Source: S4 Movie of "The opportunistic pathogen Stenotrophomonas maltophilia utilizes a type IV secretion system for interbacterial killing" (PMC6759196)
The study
The authors work on the opportunistic bacterium Stenotrophomonas maltophilia K279a, which carries chromosomal genes for a type IV secretion system (T4SS), a machine that moves macromolecules out of the cell. They mix it with other Gram-negative bacteria and follow single cells over time.

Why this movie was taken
It is one of a set pairing S. maltophilia with different species. Here wild-type S. maltophilia (intact T4SS, no fluorescent label mentioned) is mixed with Salmonella Typhi expressing red fluorescent protein (RFP). Another movie uses a mutant lacking the T4SS protein VirD4. Cells lie between an agar slab and a cover glass at 37°C. Single panel: phase contrast in grey with RFP in red overlaid; red brightness varies between cells, so the identity of very dim rods may be unsure. One image every 10 min, 19 frames, clock in hours:minutes from 00:00 to 03:00. Scale bar 5 µm.

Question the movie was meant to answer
What happens over time to the red Salmonella cells and the unlabelled S. maltophilia cells when they grow side by side, and does it depend on whether they touch?

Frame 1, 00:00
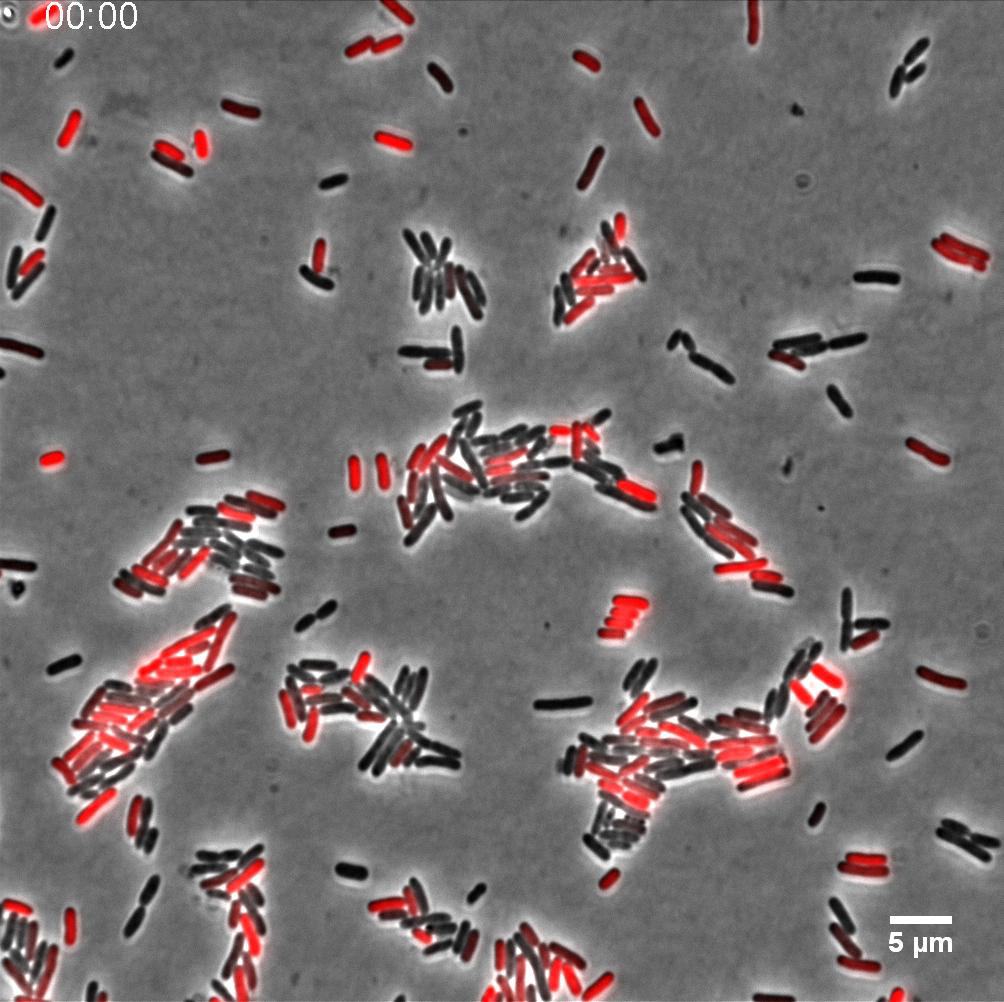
Two Gram-negative rods, *Stenotrophomonas maltophilia* and *Salmonella* Typhi, are confined in a thin layer between agar and glass, where each can feed, elongate, divide and press against its neighbours. *S. maltophilia* carries an intact T4SS, an envelope-spanning machine. In the related *Xanthomonas*, a similar system delivers toxic effectors into touching bacteria, some of which attack the peptidoglycan wall (PMC6536674). Matching immunity proteins neutralise these toxins; in *X. citri* they proved essential against a cell's own effector but not strictly required against attack by sister cells (PMC10933484). The experiment probes whether *S. maltophilia* does something comparable. Cytoplasmic RFP reports *Salmonella* integrity: if the envelope fails, a cell should abruptly lose both its RFP and its phase-dark body.

At the start, both populations look largely intact, with smooth, phase-dark rods and RFP retained within cell outlines. RFP content varies widely among *Salmonella*, probably reflecting expression differences, so the dimmest rods cannot be confidently assigned. Several rods lie as end-to-end pairs, consistent with recent or ongoing division, though one frame cannot show growth.

The arrangement supplies its own comparison. In the mixed clusters, *Salmonella* lie flank to flank with unlabelled, presumed *S. maltophilia* rods, while other *Salmonella* sit alone or in stacks of their own kind. A contact-dependent attack should hit the first group and spare the second; a freely diffusing toxin should also reach nearby isolated cells.

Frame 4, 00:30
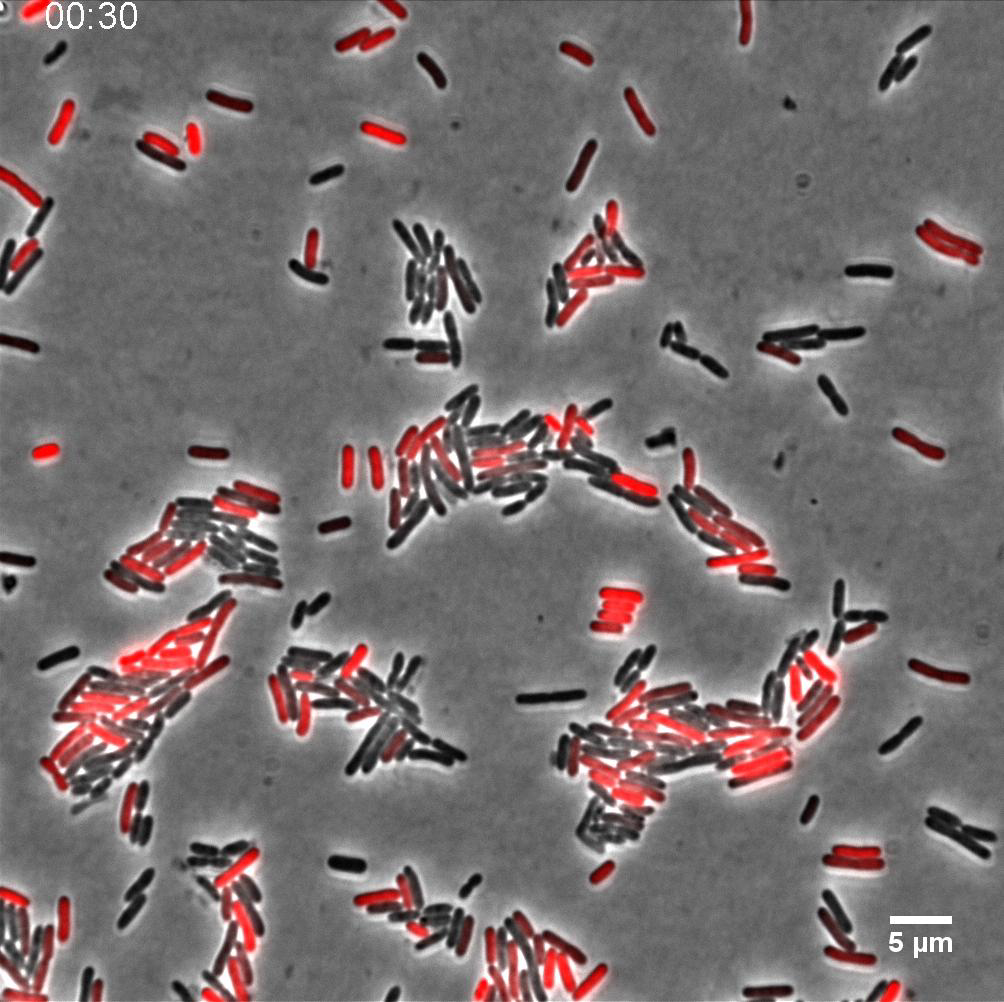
Individual *Salmonella* cells are starting to lyse while most of both populations keep growing. A brightly RFP-filled rod touching the unlabelled rods at the lower tip of the large left-hand mixed cluster loses its RFP and phase density together by 00:10, leaving a pale ghost that persists to 00:30. That combination indicates an envelope breach and escape of cytoplasm; bleaching or falling expression would leave a phase-dark body. By 00:20 a dimmer RFP rod among unlabelled rods in the bottom-left cluster has also disappeared, and by 00:30 the outer of two paired dim rods beneath the upper-left cluster is gone. This third cell lay behind its RFP-containing partner, with no unlabelled rod visibly touching it. The unlabelled rods near all three stay dark and intact.

Isolated *Salmonella* and the single-species stack of four retain RFP, and several solitary rods lengthen visibly, so conditions on the agar support growth. This fits killing at close range, mostly by contact, perhaps through T4SS effectors that weaken the wall until turgor bursts the cell. Still, most touching *Salmonella* survive, so contact is not immediately lethal, and so few events cannot exclude spontaneous lysis or identify the T4SS.

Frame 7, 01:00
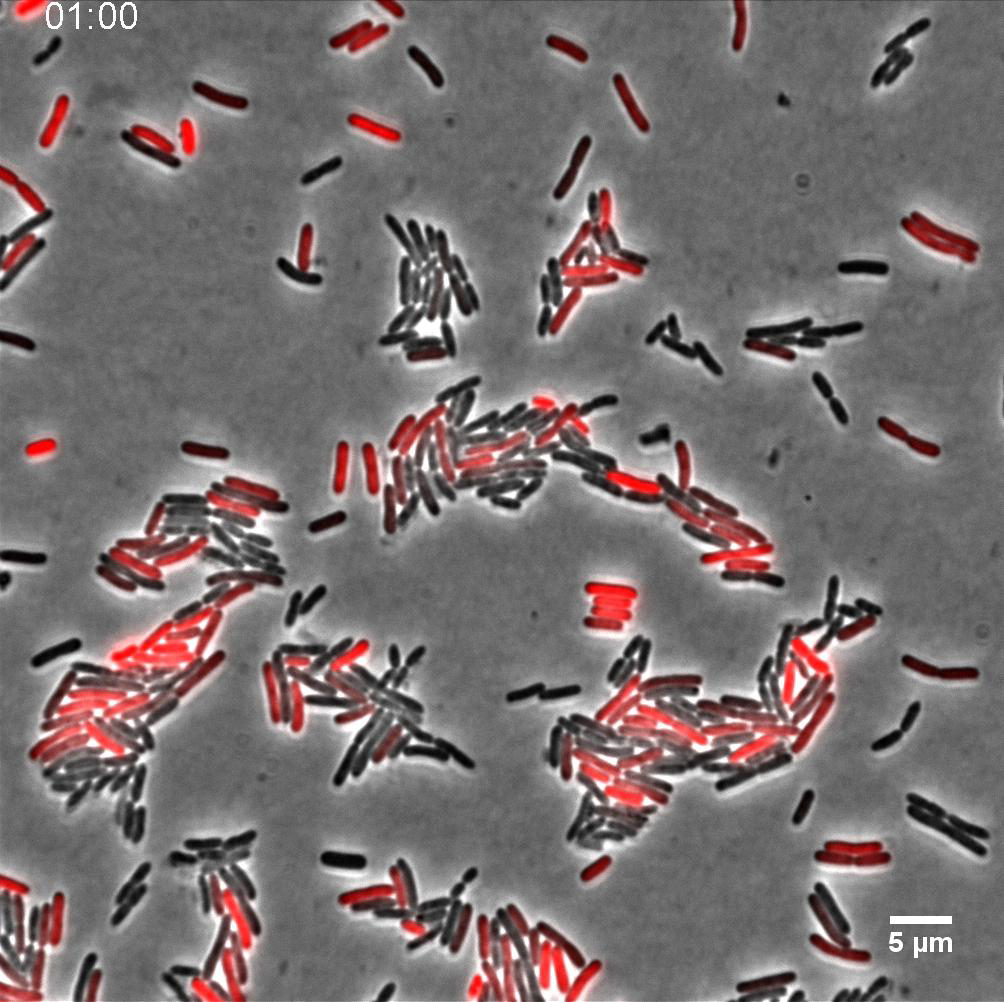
*Salmonella* lysis at contacts speeds up, with several cells lost in one ten-minute step, while both species grow around them. Between 00:30 and 00:40 an RFP-rich rod capping the lower-left corner of the large left-hand cluster, one end against unlabelled rods, disappears. Between 00:40 and 00:50 an RFP rod flanking the small group of unlabelled cells just beneath that cluster, and a bright rod lying against unlabelled cells at the top of the bottom-left cluster, both collapse to pale ghosts. On the lower edge of the right-hand mixed cluster, a bright rod keeps its RFP until 00:50 and is gone by 01:00. Losses within one frame interval fit sudden envelope rupture; any slower wall damage beforehand is not visible.

The four-cell *Salmonella* stack and isolated rods persist; one solitary RFP rod constricts at midcell, and a lone unlabelled rod finishes dividing. Generally toxic medium is therefore unlikely, and the pattern favours local killing. A nearly unlabelled rod at the left end of the upper arc also fades to a ghost by 00:50. It was thick like the *Salmonella* beside it and earlier carried a trace of RFP, so it was probably a dim *Salmonella*, though a *S. maltophilia* death cannot be excluded.

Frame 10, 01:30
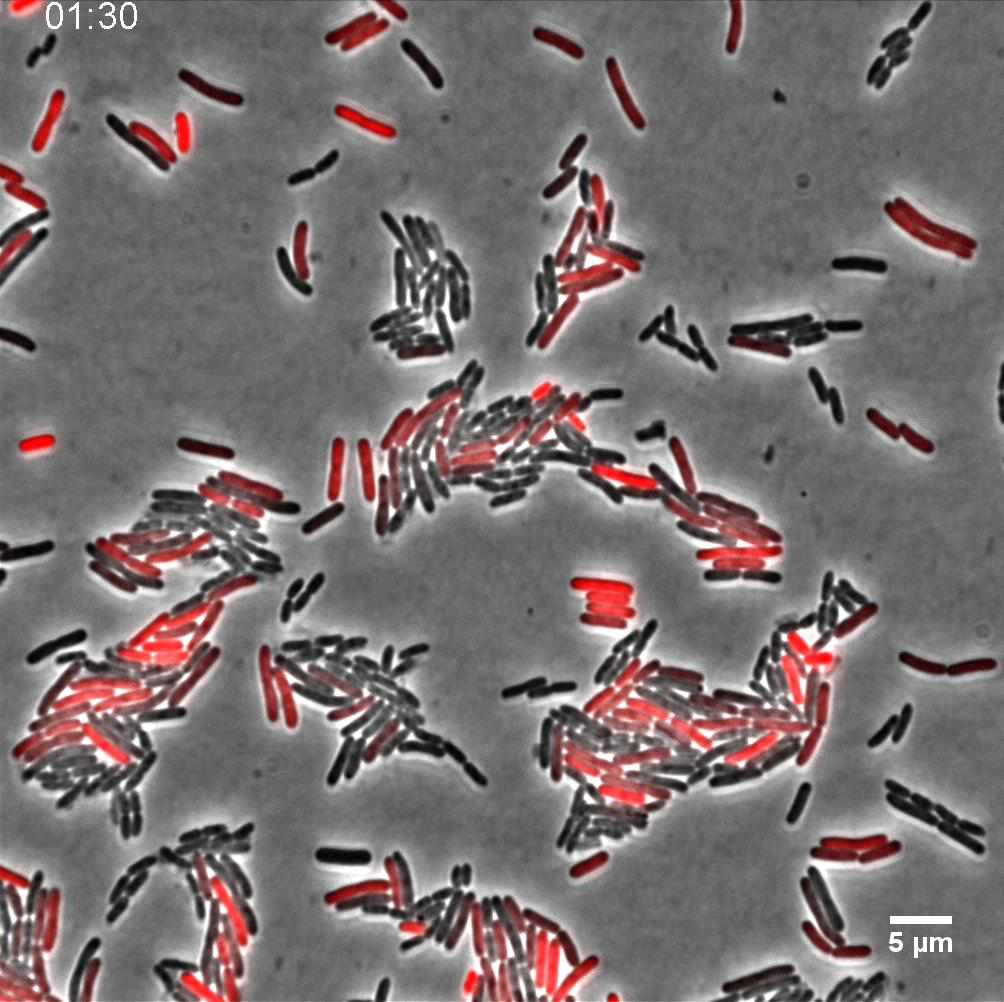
*Salmonella* deaths now concentrate where the two species interlock, and one lysis is caught in progress. In the small lower central cluster between the two large lower ones, a bright RFP rod on the upper edge, touching unlabelled cells, is lost between 01:10 and 01:20; a shorter one at its left end follows by 01:30. In the upper-left cluster, an RFP rod at the left flank vanishes by 01:10. On the lower edge of that cluster, a long dim rod looks broadened and blurred at 01:20, then leaves pale debris by 01:30. That intermediate suggests a wall yielding to turgor before the cytoplasm escapes, as expected if an effector attacks peptidoglycan, though the target is not shown. By 01:30 a short, very bright rod beside unlabelled cells on the large left-hand cluster and a dim rod at the lower edge of the upper arc are also gone. A dim rod at the right end of the right-hand cluster, mostly among other *Salmonella*, leaves a ghost.

Neighbouring unlabelled rods stay phase-dark and occupy much of the vacated border. The four-cell *Salmonella* stack survives, and two solitary *Salmonella* finish dividing, strengthening the case for contact-dependent killing over a diffusible toxin. Many touching *Salmonella* still survive, and T4SS dependence needs the VirD4 comparison.

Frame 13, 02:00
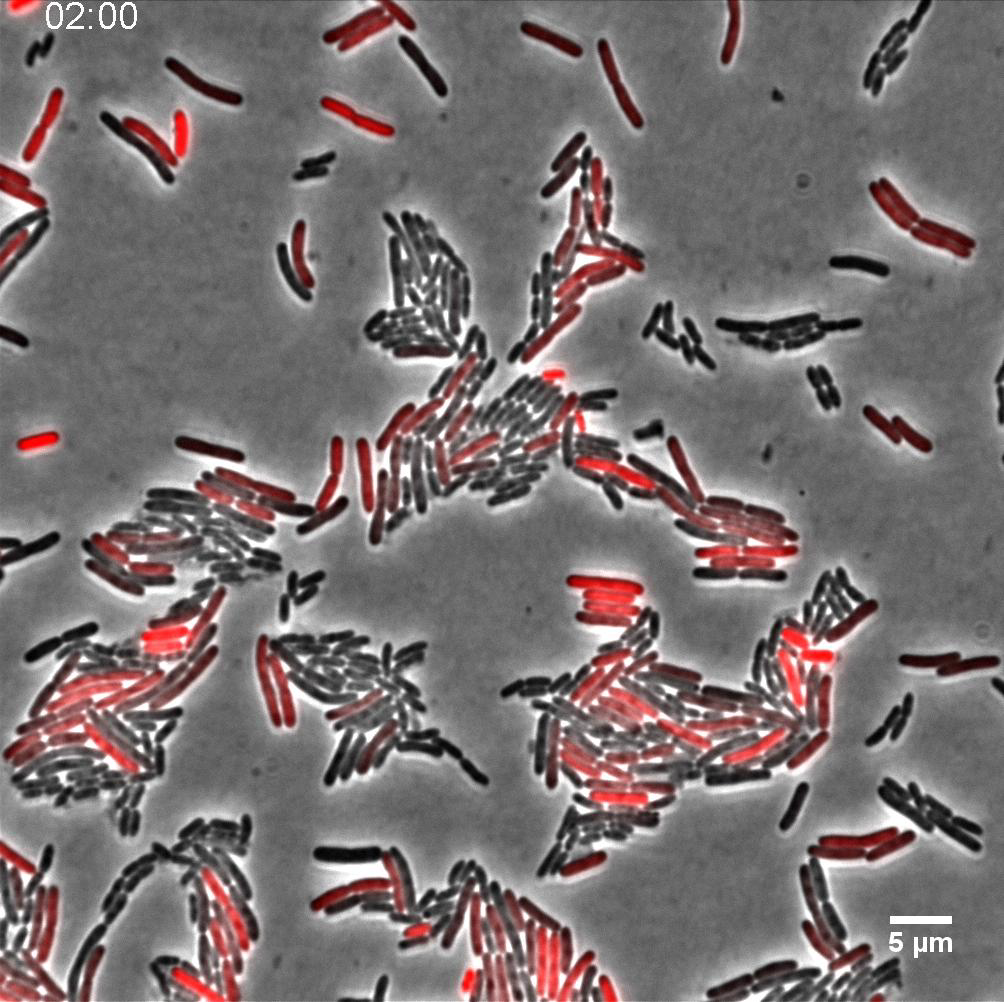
*Salmonella* killing reaches its fastest pace so far, often removing the cells most closely flanked by *S. maltophilia*. Between 01:30 and 01:40 alone, at least six RFP rods disappear. The rod bridging the upper-left and left-hand clusters leaves granular debris that probably comes from its envelope, and a bright rod inside the upper-left cluster goes with it. In the core of the upper arc two RFP rods are lost together, and the unlabelled rods around them shift and realign into the space. The dim RFP rod along the lower side of the small unlabelled group at upper right also disappears, and unlabelled rods take over that side. By 01:50 an RFP rod at the right end of the right-hand cluster leaves an empty gap, and the top bright rod of the left-hand cluster is gone. A faint RFP rod inside the lower central cluster holds out until 01:50 and is gone by 02:00.

Neighbouring unlabelled rods remain phase-dark, as expected if attackers are protected from their own toxins. Where no foreign neighbour is present, *Salmonella* keeps growing: the parallel pair at far right becomes four cells, and a solitary rod constricts at midcell. The four-cell stack remains intact, but the growing right-hand cluster now touches its lower end, weakening it as an isolated control. Some touching *Salmonella* still survive, perhaps because toxin delivery is sporadic or lethal damage takes time to accumulate.

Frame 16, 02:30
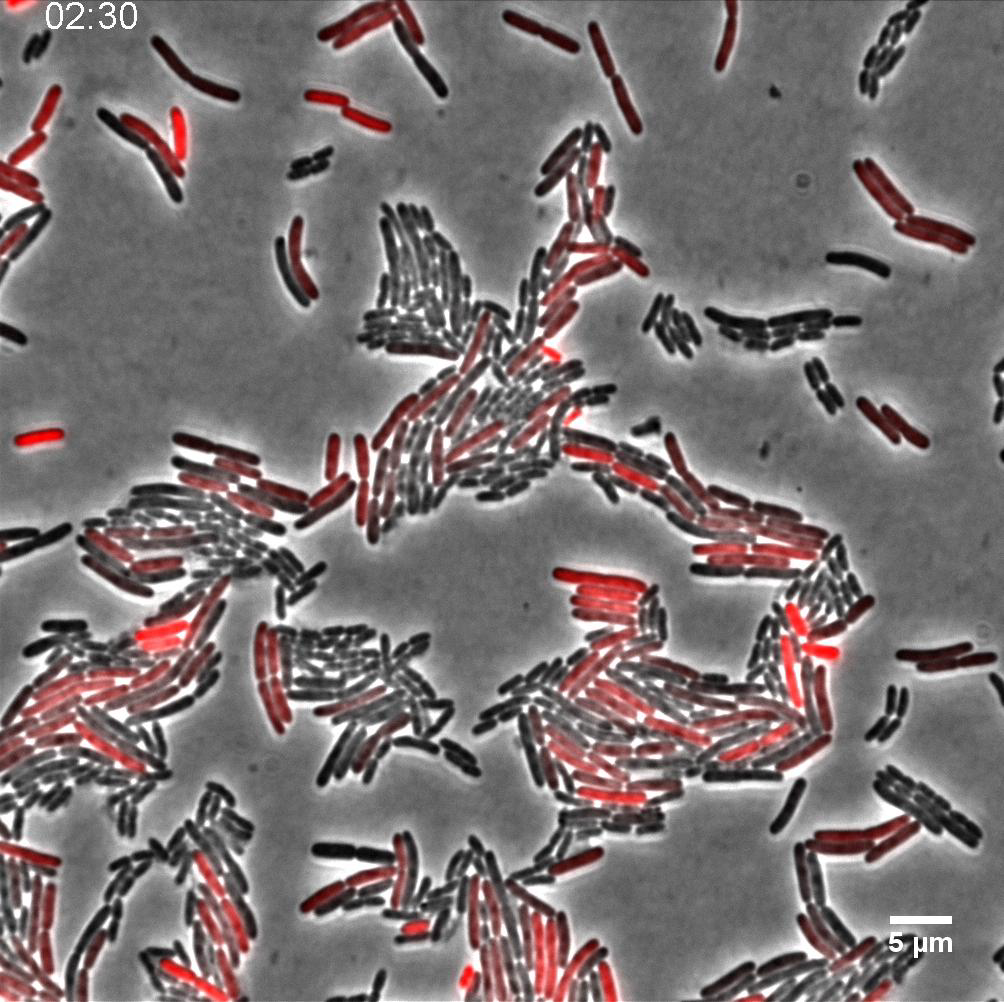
Growth and crowding now dominate, but *Salmonella* lysis has not stopped. Between 02:20 and 02:30 a dim RFP rod that was finishing division among short unlabelled rods at the bottom centre loses its RFP, and its lower daughter remains as a pale ghost. By 02:10 another dim RFP rod close by, lying against a long unlabelled rod, had also gone, leaving only faint grey material. Both species keep elongating and dividing, and this pushes formerly separate groups together: the upper arm joins the central mass, and the upper arc reaches the right-hand cluster. *Salmonella* with no foreign neighbour, such as the bright solitary rods near the top, complete division. So do RFP-rich cells in the upper arc, with *S. maltophilia* alongside, so contact does not necessarily stop growth.

The four-cell *Salmonella* stack now has unlabelled rods against the poles of its cells on one side, yet it keeps its RFP and its top cell lengthens. It has shifted from isolated control to recent-contact test. Its survival fits a lag between touching and death, or infrequent effector delivery. The slower pace than in the previous half hour may be chance among rare events, or the most susceptible cells may already be gone. The absence of obvious loss among isolated *Salmonella* still argues against a potent diffusible toxin.

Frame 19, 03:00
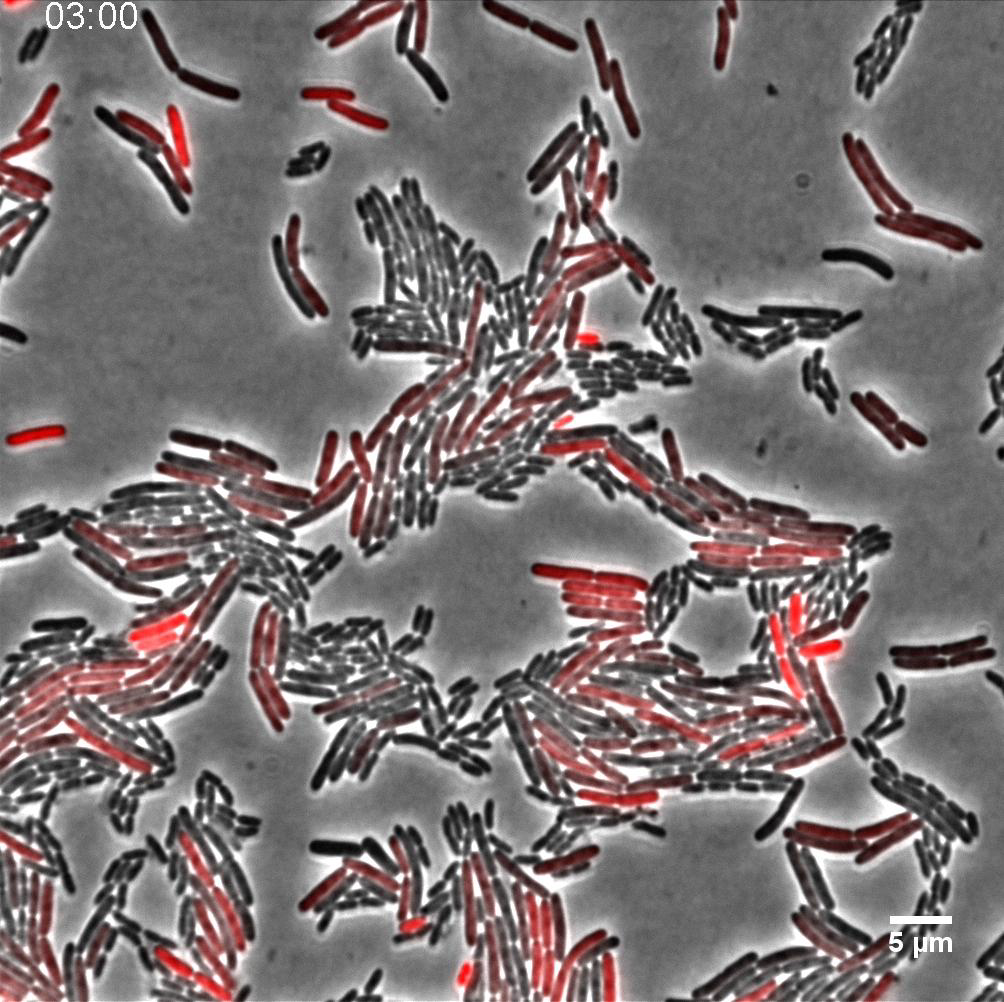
Growth, not visible killing, dominates the last half hour: I see no clear new *Salmonella* lysis, though a dim cell lost deep in a cluster could escape notice. *S. maltophilia* multiplies as short rods whose expansion probably pushes sister cells outward. A fan of unlabelled rods spreads from the central cluster toward a neighbouring group, others bridge the upper arc and the four-cell *Salmonella* stack, and unlabelled chains link groups at lower right.

The stack now faces more unlabelled rods along one flank, yet all its cells keep RFP and the top cell forms a midcell constriction. An isolated dim *Salmonella* near the upper left also divides. So contact is not sufficient for rapid death; delivery may be sporadic, damage delayed, or some cells resistant.

Overall, the *Salmonella* losses earlier in the movie cluster beside unlabelled rods while isolated cells survive, favouring contact-dependent killing. Attributing it to the T4SS requires the VirD4 mutant. Some thick, nearly unlabelled rods are probably dim *Salmonella*, which limits any count of deaths by species.

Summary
*S. maltophilia* and *Salmonella* Typhi grow in a thin layer where division pushes the two species against each other, while some *Salmonella* beside unlabelled rods suddenly lose envelope integrity. RFP and phase density disappear together, sometimes leaving a ghost or granular debris, so these cells probably lyse rather than merely dim. Losses begin by 00:10, become more frequent from 00:40, peak between 01:30 and 01:40 when at least six RFP rods vanish in one step, and fall to two between 02:00 and 02:30. In all roughly 25 to 30 RFP rods are lost. One broadened and blurred at 01:20 before leaving debris by 01:30. Wall damage yielding to turgor could explain this, perhaps caused by T4SS effectors as in *Xanthomonas*, but no effector or target is visible here. Neighbouring *S. maltophilia* mostly stay phase-dark and multiply into short rods that fill much of the mixed-cluster borders. Solitary *Salmonella* lengthen and divide, several between 01:30 and 02:30. From 02:30 to 03:00 I saw no clear new lysis, while growth merged clusters and kept *S. maltophilia* against the four-cell *Salmonella* stack, which survived.

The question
Largely answered once the companion movie is added. Many *Salmonella* touching presumed *S. maltophilia* lyse while adjacent unlabelled rods survive and divide. Compare 00:00, 01:00 and 01:40: RFP-rich cells vanish from the mixed clusters, whereas isolated *Salmonella* persist, and many have divided by 02:30. That favours dependence on contact over a potent, freely diffusing toxin. A few lost cells, such as the outer dim rod beneath the upper-left cluster at 00:30, had no unlabelled neighbour visibly touching them, so a short-range toxin, hidden contact or earlier injury remains possible. Contact is not sufficient for rapid death, because many touching *Salmonella* survive to 03:00. Uncertain identity of dim rods limits counts. This movie alone cannot attribute killing to the T4SS. In the matching movie with the VirD4 mutant, however, the two species touch over a similar extent for three hours, both grow, and I found no RFP-filled rod lost inside the field. Killing therefore depends on VirD4, as expected for T4SS delivery; crowding alone does not explain it.

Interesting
*S. maltophilia* may gain ground by dividing faster as well as by killing. One isolated unlabelled group at upper right expands from three cells to at least eleven, with part of it leaving the field, while many solitary *Salmonella* divide once. I am moderately sure; tracking lineages in single-species and VirD4-mutant cultures would separate growth from killing.

A few short, very bright *Salmonella*, including one at the top of the central cluster, keep RFP yet barely grow. Most growing *Salmonella* dim, plausibly through RFP dilution, although bleaching would contribute. The bright cells could be dormant, or damaged without lysing. Their slow growth is fairly clear, its cause is not; a membrane-integrity dye and tracking after transfer to fresh medium would test this.

Visible lysis peaks around 01:30 to 01:40 and fades after 02:00 although contact increases. Survivors might be tolerant, or T4SS activity might fall as cells crowd or nutrients run down. The stack that survives is touched mainly at its cell poles, so the geometry of contact might also matter. Confidence is low because events are few and dense clusters hide losses. Scoring deaths per contact-hour, adding fresh *Salmonella* late and rechallenging survivors would distinguish these explanations.

